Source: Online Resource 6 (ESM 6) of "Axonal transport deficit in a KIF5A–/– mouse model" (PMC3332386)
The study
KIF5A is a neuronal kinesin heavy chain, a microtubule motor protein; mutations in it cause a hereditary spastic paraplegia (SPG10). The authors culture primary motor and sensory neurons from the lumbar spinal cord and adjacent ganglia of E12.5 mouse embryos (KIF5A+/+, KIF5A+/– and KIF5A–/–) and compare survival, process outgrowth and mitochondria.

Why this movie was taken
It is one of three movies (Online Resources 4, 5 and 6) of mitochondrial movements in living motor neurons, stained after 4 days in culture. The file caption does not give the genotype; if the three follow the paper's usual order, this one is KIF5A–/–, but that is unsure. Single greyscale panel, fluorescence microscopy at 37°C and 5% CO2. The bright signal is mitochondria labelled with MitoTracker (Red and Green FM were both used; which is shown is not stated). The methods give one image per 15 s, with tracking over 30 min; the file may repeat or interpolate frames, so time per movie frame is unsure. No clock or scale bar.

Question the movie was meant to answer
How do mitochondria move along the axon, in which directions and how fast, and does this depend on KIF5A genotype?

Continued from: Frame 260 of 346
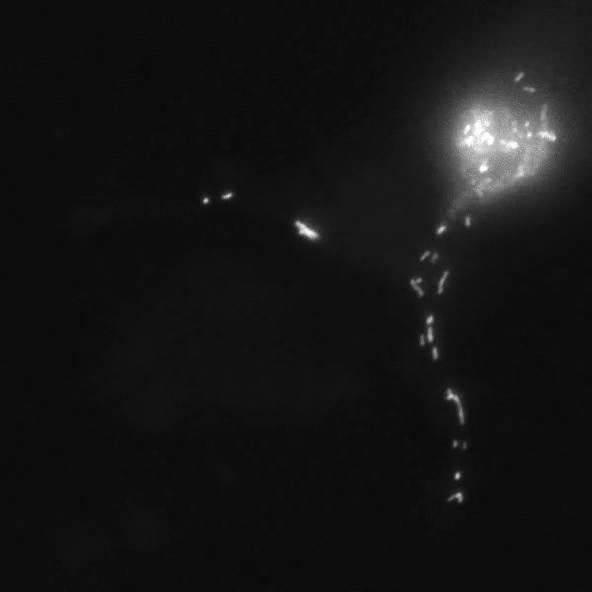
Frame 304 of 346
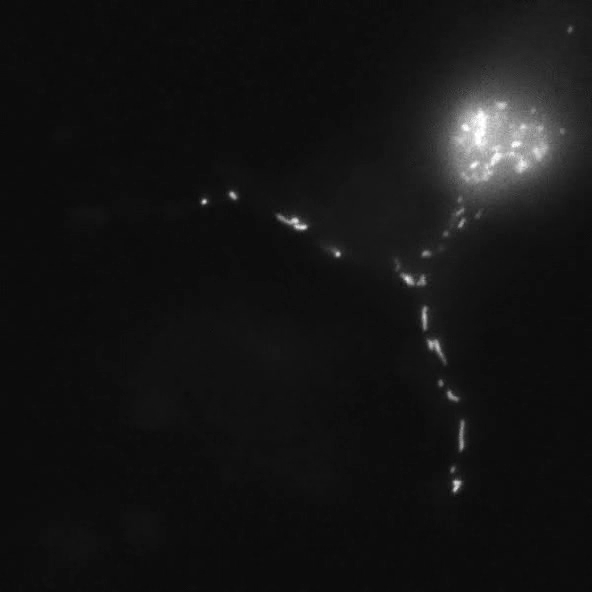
The neuron feeds its steep branch from the fork. A rod lying beside the fork first slides to the branch entrance, then joins the parallel rods inside, a stepwise outward run that fits kinesin. Farther out, a rod moves outward toward the tip as the dots ahead of it are lost, probably joining it. A compact mitochondrion then lies back near the soma side, before a long rod again reaches toward the tip and shortens. This is shuttling rather than net delivery. The outermost mitochondrion refolds near its site.

In the side branch, a faint mitochondrion appears on the soma side of the bright one and lies closer to the fork in each of the next two images, fitting a dynein-driven return. Meanwhile a tail extends from the bright mitochondrion and leaves a separate dot. The dot and bright mitochondrion together carry no more signal than the bright one had before, so fission or separation explains the dot better than a newcomer. The bright mitochondrion then shifts outward, so it was not firmly docked, while the dot holds its place.

Mitochondria gather at the branch root. Opposite the fork, the earlier pair is lost, but a small mitochondrion later lies progressively farther from the soma, again suggesting export, though focus changes there.

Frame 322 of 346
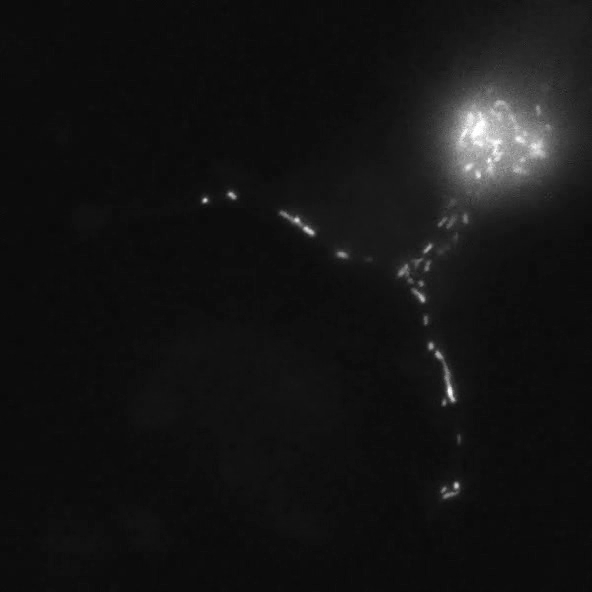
The neuron draws mitochondria back along the outer part of its steep branch. The long rod that had reached toward the tip first shifts slightly inward. It is then lost as an almost unbroken strand forms among the mitochondria nearer the fork. Dynein probably brought the rod back to join them, while one of the formerly paired rods stretched outward to meet it. Contact or fusion would look alike. The emptied stretch later gains one small mitochondrion, and the outermost mitochondrion separates into short pieces near its site.

At the fork, the cluster opens into a ring, then an arc, and finally many small pieces, with a rod at the steep branch's entrance. Fission, simple unpacking or arrivals from the soma could explain the count. That rod may be entering, or may have separated from the inner rod, which has shortened.

The side branch's bright mitochondrion unfolds into a chain, and a faint piece beside the dot edges toward the fork. Opposite the fork, the small mitochondrion moves farther from the soma, then is lost, probably leaving the field.

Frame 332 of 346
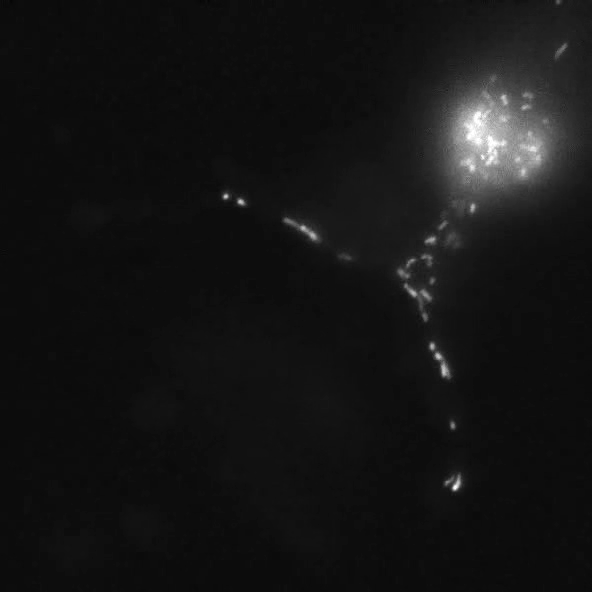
The neuron loosens mitochondria that have long been parked, including the outermost dot of its side branch. Its inner partner first moves out to merge into one bright spot, which carries about the signal of both. Two dots then lie nearer the soma, probably returned by dynein, so the meeting was more likely contact than lasting fusion. That outermost site was therefore reversible docking, not the lasting anchorage inferred earlier.

Closer to the fork, the separate dot gives way to a longer, dimmer mitochondrion at nearly the same place, and its faint neighbour is lost. The chain's inner end looks brighter because the chain has shortened; its total signal does not rise, so the dot probably stretched or dropped from focus rather than joining it.

In the steep branch, the long strand shortens from its outer end, supporting reversible contact over lasting fusion. A small mitochondrion appears beyond it, perhaps shed outward, while an extra rod nearer the fork may be a returning member. Rods then line up back to the fork, where separate mitochondria form a loose ring; this favours return, though entry from the fork could contribute. The outermost group only reshapes.

Opposite the fork, a faint rod gives way to a sharp one farther from the soma, again suggesting export.

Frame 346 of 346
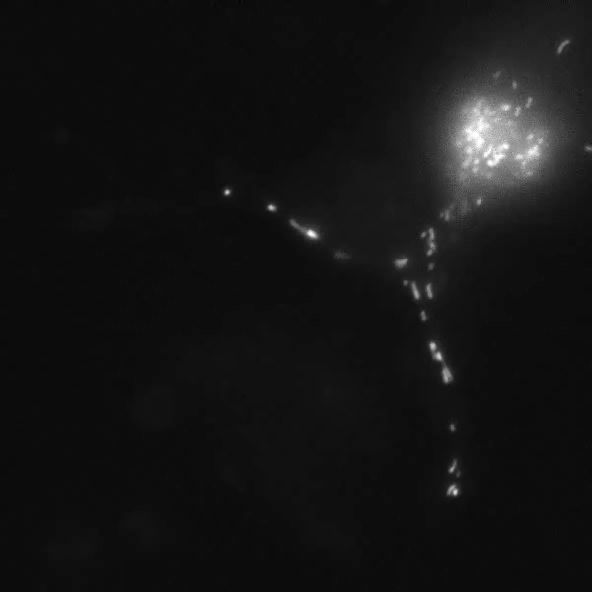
The neuron ends the movie still moving mitochondria both ways. In the side branch, the inner of the two outer dots is lost as the chain gains a bright outer end, probably after a dynein-driven return. The chain then draws inward into a compact body, leaving a separate dot near that end, so this contact too was brief.

At the fork, the ring resolves into a bright mitochondrion at the side branch's root and two parallel rods entering the steep branch. A row linking soma and steep branch bypasses that root, again suggesting separate tracks, although the sharpening of a blurred group points to a focus change.

In the steep branch, a faint piece appears beyond the small mitochondrion and next lies beside the outermost group, fitting kinesin transport. That group splits, one rod ending nearer the soma. Opposite the fork, a rod edges outward.

Mitochondrial transport therefore persists in both directions, with reversible docking. If this neuron lacks KIF5A, other kinesins can still support it, but one cell cannot show whether speed or flux is reduced.

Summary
This motor neuron keeps most mitochondria in its soma and spreads a few along two branches. Probably kinesins carry them outward and dynein returns them if microtubules are oriented as in a typical axon, while docking holds others in place. At frame 1, rods and dots are sparse in both branches. From frames 16 to 62 they are reshuffled at the fork, and a steep-branch rod advances in steps. By frame 78 that rod has returned, and a rod halfway along the side branch has been replaced by another from nearer the fork. At frames 78 to 135 the side branch's mitochondria repeatedly join into a chain and separate. By frame 185 its halfway rods have left one after the other, while the steep branch has taken in a rod from the fork. By frame 229 the chain has shortened and its last rod, after a move outward, has probably returned to the bright inner mitochondrion. Frames 255 to 304 show movement from the soma toward the fork and into the steep branch. By frame 332 the side branch's long-docked outermost dot has moved. At frame 346 both branches still hold mitochondria, and a group persists near the steep branch's outermost site. The file holds 72 distinct images, most shown for four or five frames, so it spans about 18 min if they are 15 s apart.

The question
The movie answers partly. Mitochondria move both ways, in steps broken by long pauses, and some reverse. Outward steps are best supported at frames 47 to 62 and 141 to 229 in the steep branch, and at 135 to 141 in the side branch. Inward movement is best supported in the side branch at 212 to 217 and 332 to 341, where signal lost farther out reappears nearer the soma, and is likely at 78 to 93, 145 to 154, 280 to 293 and 304 to 322. Identities are still inferred across jumps. Speed is only an estimate, since this file has no scale bar. With the scale of the two sister movies and 15 s per image, clear steps cover about 2 to 5 µm, a net 0.15 to 0.35 µm/s in either direction, ignoring pauses within an image interval. Genotype dependence is not answered: the genotype is unstated, and the sister movies show other cells, also with moving and stationary mitochondria. In retinal ganglion cells, Kif5a knockdown lowers mitochondrial velocity and outward transport (PMC8947766). If this neuron is KIF5A–/–, transport is not abolished, probably because KIF5B, KIF5C or other kinesins contribute; reduced speed or flux remains possible.

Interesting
Clusters and chains are temporary (frames 62 to 135, 229 to 236, 322 to 346). Neighbours may touch without fusing, or fuse briefly and divide. When the side branch's two outer dots merge and part again near frames 328 to 332, their summed signal is kept. Reversible gathering is fairly sure, its mechanism is not. Photoactivatable matrix GFP would show whether contents mix.

Some sites hold mitochondria for long periods. The steep branch's outermost site stays occupied while its mitochondria reshape, and the side branch's outermost dot holds its place for 68 of 72 images, until about frame 327. The site halfway along that branch holds successive rods. Syntaphilin anchoring or local calcium holding Miro could explain this. Long occupancy is clear; tethering is a guess. Syntaphilin knockdown and calcium imaging would test it.

Mitochondria before the fork often lie in two rows, one toward each branch (frames 110, 255 and 346). The neuron may sort its supply onto separate microtubule tracks early, or two neurites may overlap. Confidence is low. Membrane, tubulin and axon-dendrite labels with faster tracking would tell, and EB3 comets would show track polarity.

